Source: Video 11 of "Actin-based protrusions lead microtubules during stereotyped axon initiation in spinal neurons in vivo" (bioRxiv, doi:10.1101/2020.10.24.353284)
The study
The authors sparsely label single cells in the spinal cord of living zebrafish embryos by mRNA injection, film them by confocal time lapse from about 16 hours post fertilisation, and ask which cytoskeletal parts and outside cues govern where and how a neuron starts its axon.

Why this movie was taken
It belongs to the test of axon initiation when microtubules are depolymerised. Embryos were bathed in nocodazole (5 µg/mL). The neuron filmed had not yet extended an axon before the drug. Left panel, "Merge": membrane marker (grey) plus lifeact-Ruby, which labels F-actin (green). Right panel: lifeact-Ruby alone. Each frame is a transverse reconstruction from a confocal z-stack of the same cell. The printed clock runs from -10 to 170 min, with 0 min at nocodazole application; later frames may read "Nocodazole added". There are 9 frames; the exact interval is not stated. No scale bar or axis labels are visible in the two frames checked. Neighbouring cells were sometimes edited out of the paper's images; whether that was done here is not stated.

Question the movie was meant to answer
How do the neuron's shape, protrusions and F-actin behave before and during nocodazole treatment?

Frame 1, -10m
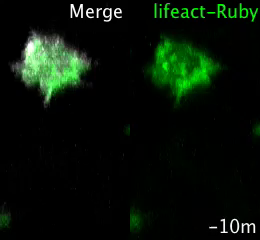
This is a young spinal neuron in a living zebrafish embryo, caught in transverse view before it has grown an axon. A neuron at this stage starts an axon by pushing out membrane with polymerising actin. Filopodia and lamellae probe the surroundings, most withdraw, and one is stabilised. In cultured neurons, the first protrusion can form with microtubules depolymerised, but microtubules then enter and consolidate it (PMC10913830), while actin cortex and myosin tension are thought to restrain the rest of the surface. Nocodazole, due in ten minutes, binds tubulin and depolymerises dynamic microtubules, so the experiment asks whether actin alone can launch and hold a protrusion, and whether it does so in the right place.

For now the untreated cell is already exploring. Its soma is angular, with short, faint membrane projections on opposite flanks and one tapering process from the edge that is probably ventral, since untreated neurons filmed in the same view send their axons that way. Lifeact-Ruby is uneven: F-actin is enriched from the cell's middle to the ventral edge on one side and continues into the process base, with another patch at the opposite dorsal corner. Any ventral bias is therefore partial, and part of the bright ventral rim comes from a small dorsoventral offset between the two channels. The process is far shorter than the soma, and a single frame cannot show whether it is a transient filopodium or an axon precursor.

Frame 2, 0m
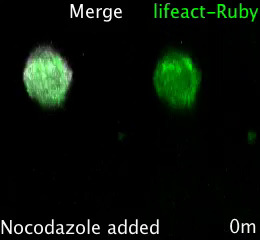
The neuron has pulled in its protrusions and rounded up, so its surface now looks governed by cortical contraction rather than outward actin-driven growth. The tapering process and flank projections are gone, leaving a compact, smooth oval, about a quarter smaller in projection, with one small membrane bulge on a flank. The process was therefore not yet stable enough to survive this interval.

F-actin persists but is rearranged. Lifeact-Ruby no longer concentrates toward the probably ventral edge, and its brightest patches now lie toward the opposite side, with a weaker band along one flank. The earlier actin distribution was thus reversible.

In a breast-cancer line, nocodazole frees the Rho activator GEF-H1, RhoA is activated, and many cells have rounded by 30 min (PMC7399486). A similar contraction could act here, though this cell is already round at the stamped time of drug application, so exposure before this frame is uncertain and neither microtubules nor myosin is labelled. Two untreated neurons of the study, filmed for about two hours before or around axon initiation, never become this round, which makes a purely spontaneous retraction less likely. Disturbance during drug addition remains possible; later frames should show whether rounding lasts.

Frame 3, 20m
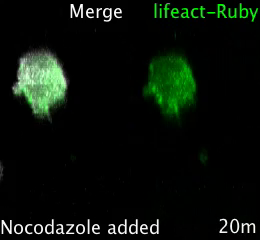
The neuron has resumed protruding 20 minutes into nocodazole, so the rounding was temporary, which weakens my earlier suggestion that sustained contraction after microtubule loss had taken over the cell surface. The probably ventral end has drawn out into a blunt taper tipped by a fine, filopodium-like spike, and a stubby lobe has appeared on the flank opposite the earlier bulge, which is gone.

F-actin has shifted only partly with the shape. Lifeact-Ruby now shows bright spots in the taper and along the edge between taper and lobe, but its broadest strong signal lies along the flank that is not protruding, opposite the lobe. Relative to membrane, the spike carries about as much lifeact as the cell average, so F-actin is present where the cell extends without being clearly concentrated there. Actin polymerisation probably still pushes the spike out. The lobe has about 30% less lifeact per membrane than the whole cell, so it could be a pressure-driven bleb rather than an actin-driven protrusion.

Protrusion has returned to the end that carried the first process, hinting that a positional bias survives. However, microtubules are unlabelled, and drug penetration into the embryo may still be incomplete.

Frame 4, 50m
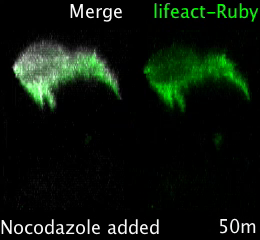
The neuron has launched a large protrusion 50 minutes into nocodazole, so the actin machinery can drive substantial outgrowth under the drug. A broad arm, roughly as long as the soma is wide, now leaves the flank opposite the earlier lobe. It bends toward the probably ventral side and narrows to a point. The ventral taper has split into two short prongs, while the lobe has shrunk to a small corner, so it was transient.

Lifeact-Ruby is strong in the prongs and the outer arm to its tip, but weak across much of the soma. F-actin is therefore concentrated where the cell is extending, probably with polymerisation pushing membrane forward. The arm's thick base suggests that cytoplasm has flowed in too.

Outgrowth is no longer confined to the ventral end, which qualifies my earlier hint of a preserved bias. Whether the arm is a nascent axon or a transient protrusion is unresolved, and residual drug-resistant microtubules could still support it.

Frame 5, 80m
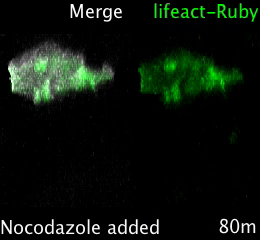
The neuron has failed to hold its long arm. Over these 30 minutes the curved, pointed outer part withdrew, leaving a short, blunt stub pointing sideways, while the soma broadened into what had been the arm's thick base. The ventral prongs have also shortened to low stumps, so protrusions regressed at both sites. This argues against the arm having been an established axon.

F-actin has not disappeared. Lifeact-Ruby is brightest at the stub's base, where it is about twice the cell average relative to membrane, and in a small spike beneath it; it persists in the stumps and in a new patch over the soma. The stub's flared tip carries only average lifeact, so F-actin has become concentrated at the root of the retracting arm rather than at its end, perhaps as a contractile or reinforced cortex.

Actin can therefore probably launch a large protrusion under the drug that is then lost. That loss need not come from missing microtubules: this neuron withdrew its processes around drug addition, and an untreated neuron of the study also extends and retracts protrusions for over an hour before its axon appears. The straight, sharp opposite flank probably reflects image trimming, so a protrusion on that side could be hidden.

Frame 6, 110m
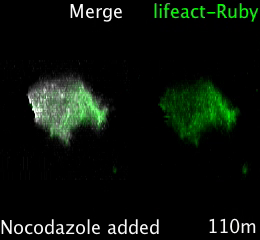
The neuron is still remodelling 110 minutes into nocodazole, but neither site of protrusion has matured into an axon. The cell has become more compact from side to side, though image trimming on one flank may add to this, and the stub left by the long arm is now a short, thick beak angled toward the probably ventral side. The ventral stumps have re-formed a ragged taper with a small point, so this site has protruded again after regressing.

F-actin has moved with these changes. The lifeact-Ruby patch over the soma has gone, and signal is now strongest along the beak's flank and into its tip, with a weaker streak toward the ventral taper. Relative to membrane, the tip has gone from about the cell average at 80 minutes to nearly twice that, suggesting renewed polymerisation or a reinforced cortex at the end of the protrusion. Actin polarity thus persists under the drug, but here it favours the flank over the ventral site. The protrusions so far are short or transient, as they also are in an untreated neuron of the study before it forms an axon, so their instability does not itself reveal a need for microtubules. Microtubule loss itself remains unshown.

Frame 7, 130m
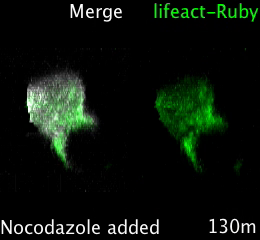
The neuron has shifted its main outgrowth to the probably ventral end, 130 minutes into nocodazole. Within 20 minutes the ragged taper there has become a single narrow process, a little over half the soma's height, while the beak on the flank has shrunk to a small sideways spur. The two sites may be competing for actin, membrane or cortical tension, though they could also be fluctuating independently.

Lifeact-Ruby now fills the new process, brightest along its proximal shaft and continuing to the fine tip, whereas the beak's signal has withdrawn mainly to its base. Relative to membrane, both shaft and tip carry almost twice the cell's average lifeact. F-actin has therefore built up within the advancing process, probably as bundles that push or stiffen it. This is the pattern an untreated neuron of the study shows before and during axon initiation, when F-actin gathers in its ventral outgrowth.

This site also carried the untreated process, which revives the hint of a lasting positional bias and qualifies my view that actin's output stays short. The process is thus a candidate nascent axon made under the drug. The earlier arm collapsed, so whether this one is an axon depends on persistence.

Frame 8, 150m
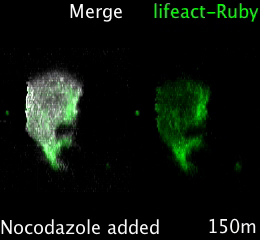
The neuron has kept its ventral outgrowth for another 20 minutes, so this protrusion is persisting where the earlier arm collapsed. The tip reaches about as far as before, while the base has widened as the soma extended down into it, turning the narrow process into a stout taper. Cytoplasm has probably moved into the base.

The taper now carries a short side prong, separated from the soma by a narrow gap, and the flank beak is gone from its former position. The prong could be a new branch or the beak displaced ventrally; the interval is too long to tell. Lifeact-Ruby is strong in the taper and prong, about twice the cell average relative to membrane, so F-actin is probably supporting both. A second band lines the flank above the gap, perhaps cortex reinforced as the beak withdrew.

Continued occupation of the ventral site strengthens the case for a positional bias under nocodazole. Neither the pause nor the side prong marks a defect: an untreated neuron of the study holds its nascent axon for about 30 minutes before it grows, and untreated nascent axons also bear side projections. The process therefore still fits a nascent axon, with microtubule loss unshown.

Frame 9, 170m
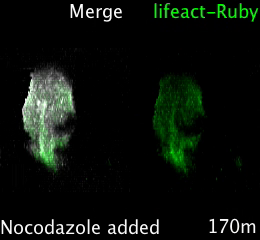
The neuron still holds its ventral outgrowth 170 minutes into nocodazole, so the process has now lasted at least 40 minutes, unlike the arm, which was lost within 30. The tip reaches about as far as 20 minutes ago, and the taper is broader and blunter, with a faint new membrane fringe on the side opposite the prong. The prong and the gap above it persist, so the fork has lasted at least this interval.

F-actin is now concentrated in the taper. The lifeact-Ruby band on the flank above the gap has faded much more than the taper, as expected if that cortical reinforcement was temporary. A streak of membrane and weaker lifeact runs from mid-soma into the taper, perhaps an actin-supported ridge or a surface fold seen in projection. Lifeact has dimmed overall while membrane has not, so bleaching of that label may contribute.

A persistent, actin-rich ventral process is what a nascent axon looks like in untreated neurons, so actin can probably establish one under nocodazole. The lack of growth is not yet a failure: an untreated neuron pauses for about 30 minutes before elongating, and another shows no steady lengthening for 40. Whether this process could become a growing axon without microtubules, which are unlabelled here, is left open because the movie ends.

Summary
A young neuron probes its surroundings with actin-driven protrusions. In cultured neurons, microtubules are thought to help turn a chosen protrusion into an axon. Before nocodazole (-10 min), this neuron had a short process at its probably ventral edge, small flank projections and uneven F-actin. By 0 min it had retracted them and rounded up, with F-actin redistributed. By 20 min it was protruding again, with a fine spike at the ventral end. At 50 min a long arm extended from one flank; by 80 min it had collapsed to a stub, and the ventral prongs had shortened. Both sites were remodelled at 110 min. By 130 min a narrow, actin-rich ventral process dominated while the flank beak shrank. That process thickened and forked by 150 min and remained at 170 min with little change in reach. Actin probably drove these changes, with cytoplasm flowing into the thicker bases. The neuron thus made several transient protrusions in different directions, then one persistent, actin-rich ventral process resembling a nascent axon.

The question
The movie largely answers it for this cell. The untreated neuron had short protrusions and uneven F-actin (-10 min). It rounded up as nocodazole was applied, then kept F-actin and went on protruding and retracting: a spike at 20 min, an arm at 50 min that had collapsed by 80 min, and a ventral process from 130 to 170 min with about twice the average lifeact-Ruby relative to membrane. An untreated neuron of the study also makes transient protrusions first, then holds a nascent axon for about 30 minutes before growth. A 40-minute hold without elongation is therefore close to the normal course and does not show that elongation failed. Limits remain: microtubules are unlabelled, only one or two frames precede drug action, this is one cell, one flank appears trimmed from 80 min, and a transverse view may miss growth along the body axis. Later growth without microtubules is not tested here.

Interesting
1. The neuron rounded up between -10 and 0 min, then recovered by 20 min; two untreated neurons of the study never became this round. This could be a brief RhoA–myosin contraction or a response to handling, with spontaneous retraction less likely. Confidence is high for the shape change, low for its cause. Test: vehicle controls, a myosin reporter and ROCK inhibition.

2. Flank and ventral outgrowths changed dominance: the arm was the larger at 50 min, whereas by 130 min the ventral process had grown as the beak shrank. They may compete for actin, membrane or tension; in neutrophils, membrane tension from one front limits actin assembly elsewhere (PMC4900667). Confidence is low to moderate, because both regressed together by 80 min. Test: faster imaging, and laser ablation or local Rac activation at one site, watching the other.

3. The ventral taper's side prong bordered a persistent gap at 150 and 170 min. It may be an exploratory side projection, such as untreated nascent axons also carry, or the displaced beak, or the neuron may be growing around an unlabelled neighbour. Confidence is low; trimming or projection could contribute. Test: label all membranes and follow the unedited volume in three dimensions.

